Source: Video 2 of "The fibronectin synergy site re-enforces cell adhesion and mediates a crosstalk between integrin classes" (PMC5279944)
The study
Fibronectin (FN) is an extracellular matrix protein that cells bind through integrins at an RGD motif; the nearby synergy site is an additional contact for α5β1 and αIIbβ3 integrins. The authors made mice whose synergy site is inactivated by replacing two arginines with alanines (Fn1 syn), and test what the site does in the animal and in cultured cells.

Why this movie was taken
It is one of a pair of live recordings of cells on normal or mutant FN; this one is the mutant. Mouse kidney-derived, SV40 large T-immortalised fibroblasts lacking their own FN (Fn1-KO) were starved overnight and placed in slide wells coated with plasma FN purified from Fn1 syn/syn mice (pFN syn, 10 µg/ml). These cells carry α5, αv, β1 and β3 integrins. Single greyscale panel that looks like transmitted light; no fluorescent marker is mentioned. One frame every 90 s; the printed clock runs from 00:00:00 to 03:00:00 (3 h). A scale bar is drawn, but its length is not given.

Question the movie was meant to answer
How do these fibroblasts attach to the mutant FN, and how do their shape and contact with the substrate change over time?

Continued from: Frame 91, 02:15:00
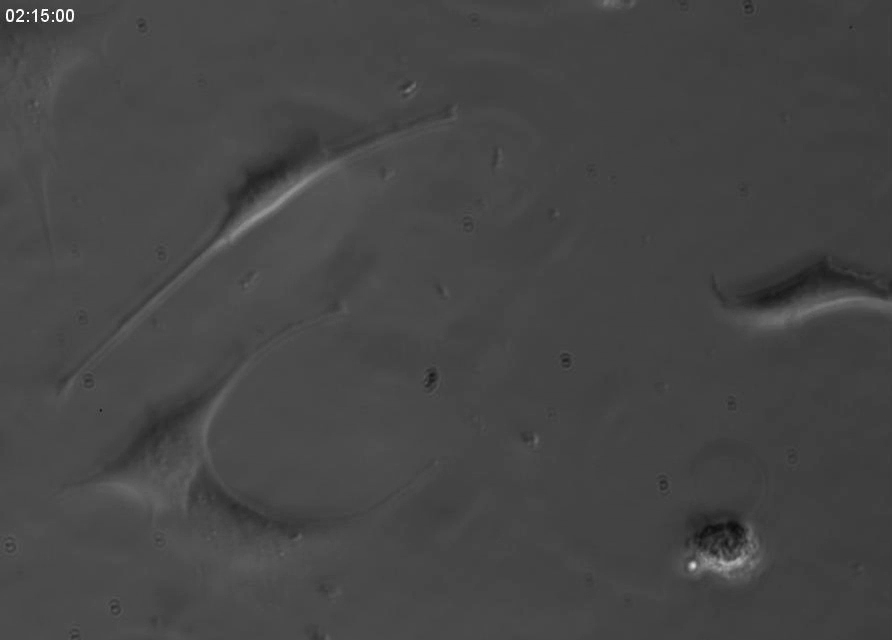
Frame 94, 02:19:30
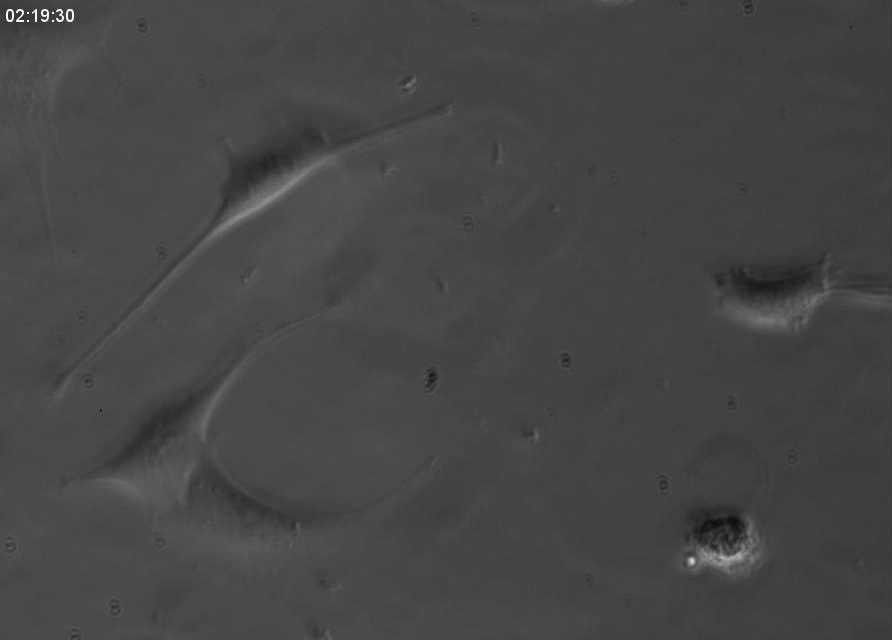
The right-hand fibroblast loses the one-sided extension it had just built: its mass gathers back at the near end while the arm thins. By 02:16:30 its lower flank bulges and the hooked strand is no longer distinct. A folded ruffle rises on that flank at 02:18:00. By 02:19:30 the body is short and blocky, joined to something out of view by a few thin, straight strands. Actomyosin has probably drawn the cytoplasm back while distant contacts stay attached, leaving taut tethers or retraction fibres. This answers my doubt about that polarity: it did not last. Some bonds to the mutant FN still seem to bear load, but that does not hold the cell spread, and nothing here separates a synergy-site defect from this cell's own variability.

The upper cell keeps its spindle shape and grows a spike from its outer flank that persists from 02:16:30, briefly knobbed, so side protrusion continues without broadening into a lamella. The lower-left pair and the granular cell barely change.

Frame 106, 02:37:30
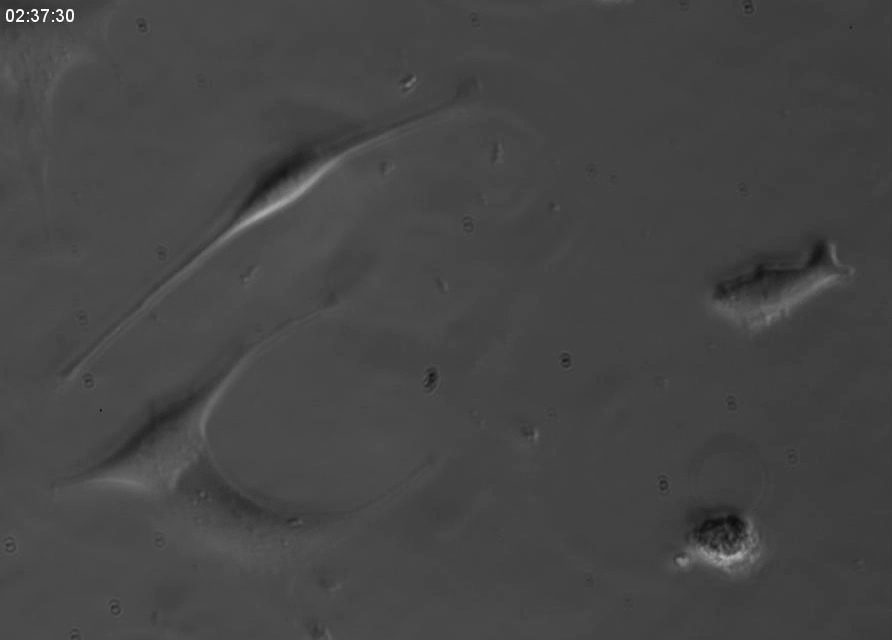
The upper fibroblast gives up its side protrusion and concentrates its activity at its two ends. Its outer spike and broad shoulder are drawn in by 02:25:30, leaving a smooth, narrow spindle by 02:28:30, so that spike was not a lasting contact. Actomyosin probably tightens this flank while the terminal adhesions hold. After 02:31:30 the far arm advances and ends in a small fan, and by 02:37:30 the lower-left tip has drawn back slightly. This pairing fits a front and a tail, and the thick body has crept toward the far end by about 0.4 scale-bar lengths since 00:54:00. Both ends have reversed before, though, and the tail tip stays near its old site, so the cell redistributes its mass more than it travels.

The right-hand fibroblast's tethers still reach out of view at 02:25:30, but by 02:28:30 they have shortened to a knobbed arm. Their distant bonds to the mutant FN probably detached or the strands broke, so the load-bearing I inferred was temporary. Spikes then line its lower flank and mostly shorten, while the far end forks: another short-lived probing cycle. The lower-left pair holds its taut arc, and the granular cell remains unspread.

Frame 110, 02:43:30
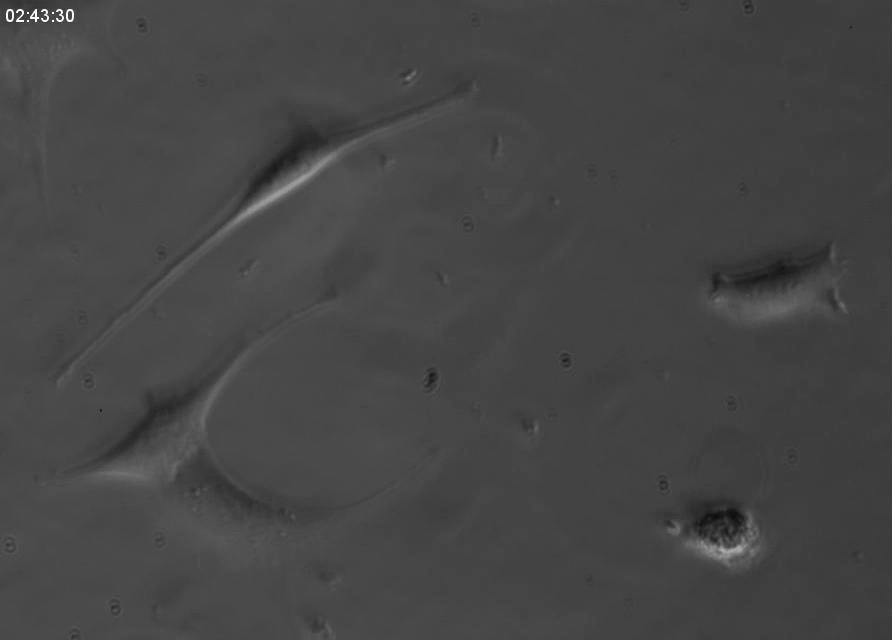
The upper fibroblast shifts its protrusions again, which weakens a simple front-and-tail reading. Its lower-left tip, which had drawn back, creeps outward again relative to the substrate, while the fan on the far arm narrows to a small knob. A faint, pointed protrusion also rises from its outer shoulder by 02:40:30 and is still there at 02:43:30, so the flank was not quieted for long. The thick body still edges slightly toward the far end. Actin assembly probably keeps switching between sites while tension holds the spindle, so any net movement is slow.

The right-hand fibroblast loses its lower-flank spikes by 02:40:30 and opens its fork into two separate corners. The edge between them is concave by 02:42:00, and by 02:43:30 the corners are distinct, with dark knobs at the other end. Adhesions to the mutant FN probably pin these corners while actomyosin pulls between them, but similar corners were lost before. The upper lower-left cell lengthens its outer process while its arc holds. The granular cell remains unspread, and the bright knob at its edge starts to come away from 02:42:00.

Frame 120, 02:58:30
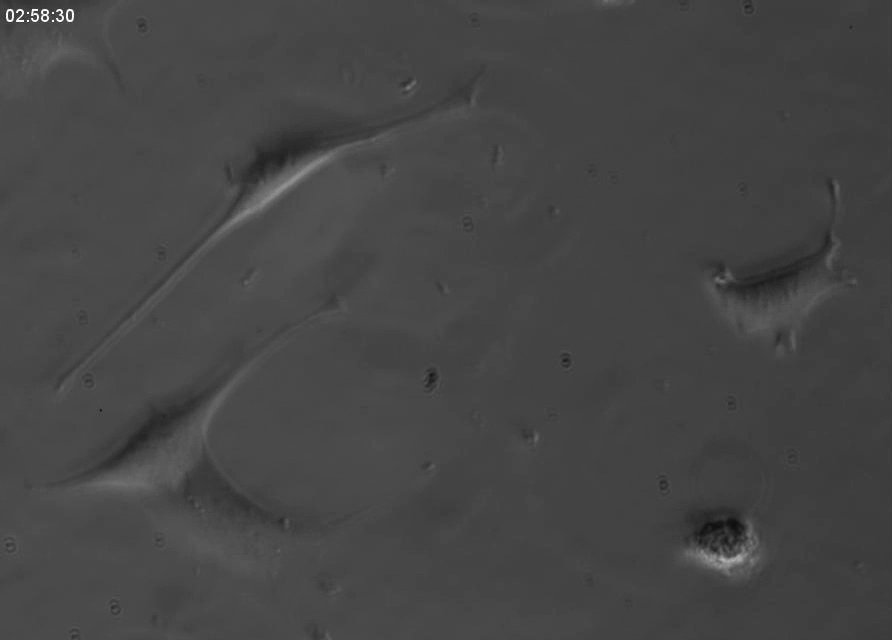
The right-hand fibroblast shifts its protrusions again, this time into a more spread, cornered shape. By 02:46:30 its lower margin frays into small spikes. Its far end then pushes up a hooked arm, which thins into a long, fine process by 02:58:30. The lower flank sinks into a concave-sided sheet with a two-pronged tip, probably as new contacts with the mutant FN hold the corners while actomyosin pulls between them. Its earlier corners failed within minutes, so stability remains unproven.

The upper cell advances its far tip into a forked point while its lower-left tip holds. Its outer shoulder flattens and shifts toward that tail end, leaving a small spike, so protrusion and body movement are uncoordinated. The left-border cell withdraws its long process, and the lower-left pair keeps its arc.

The granular cell's bright knob now travels away while the cell stays put, so it was a loose fragment or particle rather than part of a spreading edge. It probably lands on the right-hand cell's near end. The rounded blister stays on the granular cell.

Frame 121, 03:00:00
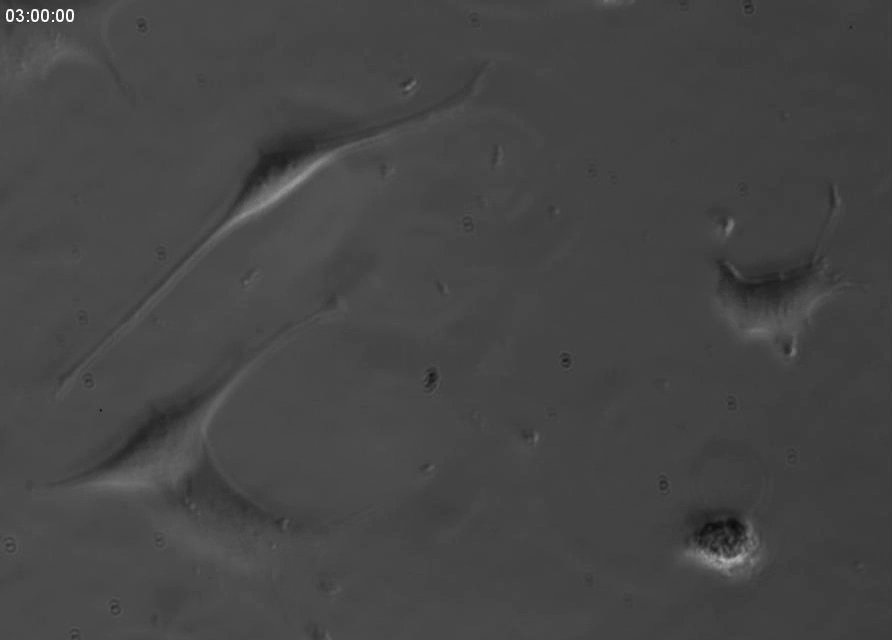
The right-hand fibroblast is still remodelling its edges as the movie ends, but its spread, cornered shape survives this interval. Its upper edge bows more deeply between two corners, probably as actomyosin pulls between adhesions. The hooked arm thins to a strand at its base while its tip barely moves, as expected of a tethered process under tension. The far flank frays into fine filaments, and the two-pronged lower tip merges into one knob. The particle at the near end is now clear of the cell, which supports a loose fragment that was never firmly bound.

The upper cell loses one prong of its far tip and its shoulder spike but keeps its spindle; the left-border cell's process lengthens slightly.

Over three hours, most of these cells attach, flatten and polarise on mutant FN, so an intact synergy site is not essential for that here. The granular cell never spreads. Whether spreading is slower or weaker than normal requires the companion movie, and αv-class compensation remains inference.

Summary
Fibroblasts spread when integrins bound to fibronectin's RGD motif link to actin, so that protrusion extends the edge, adhesions hold it and myosin pulls against them. This is known from other work; the movie shows only shape.

At 00:00:00 most cells are rounded. By 00:07:30–00:12:00 several extend uneven margins, and by 00:18:00 bodies are sinking and widening. From 00:25:30 cells form corners joined by straight edges, and by 00:39:00 two are elongating into spindles. By 01:10:30 these have long processes and taut, concave flanks, probably reflecting actomyosin tension between anchored ends. They largely keep this form to 03:00:00, while their tips repeatedly advance and retreat. The upper cell's body first slides toward its lower-left end (to 00:54:00), then creeps back the other way by about 0.4 scale-bar lengths, so there is slow body movement but little net displacement. The lower-left pair comes to share a smooth arc by about 01:42:00–01:52:30. The right-hand cell instead cycles through spreading and collapse, including a one-sided extension at 02:15:00 that is lost by 02:19:30, and ends cornered but small. The granular cell blebs within minutes, grows a blister and never spreads.

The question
The movie answers this partly. It clearly shows how shape changes: cells go from round (00:00:00) to protruding (00:12:00), then to elongated, tensed forms (01:10:30) that mostly persist (02:19:30, 03:00:00). Most of the few cells in view therefore spread and polarise on the mutant FN, with the right-hand cell unstable and the granular cell unspread. Contact with the substrate is only inferred, from fixed tips, concave edges and tethers, because adhesions are not labelled. In the companion movie on normal FN, one cell is already flat by 00:04:30, but others stay domed to about 00:54:00 and one never spreads. The ranges overlap, so these few cells do not establish a delay. In the study's β1-only fibroblasts, most cells already spread by 00:12:00 on normal FN, but on the mutant most are still round at 00:31:30. That contrast fits αv-class integrins supporting spreading here, as reported elsewhere up to a force threshold (PMC9265582), but it compares different cell lines and this movie does not show it directly.

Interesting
First, the right-hand cell repeatedly spreads and collapses while its neighbours stay elongated. Its adhesions may mature poorly under load, perhaps because its integrin levels or contractility differ. The cycling is clear; the cause is a guess. Labelled paxillin, traction force microscopy and mild myosin inhibition, on both FN types, would test this.

Second, the lower-left pair shares one continuous concave arc from about 01:42:00–01:52:30, still present at 03:00:00. The cells may be mechanically coupled, or one may simply overlap the other. I am fairly sure of contact, unsure of coupling. Cadherin and actin imaging, plus laser cutting of the arc to look for recoil in both cells, would distinguish these.

Third, the granular cell pushes out dark blebs by 00:03:00; one becomes a thin-walled, rounded blister that widens until about 00:54:00 and remains at 03:00:00. It moves with the cell, so it is not an optical mark. It is probably a membrane balloon from a dying cell, making the failure to spread a viability problem rather than an effect of the mutation; unspread cells also occur on normal FN. A membrane dye with a viability stain would tell.

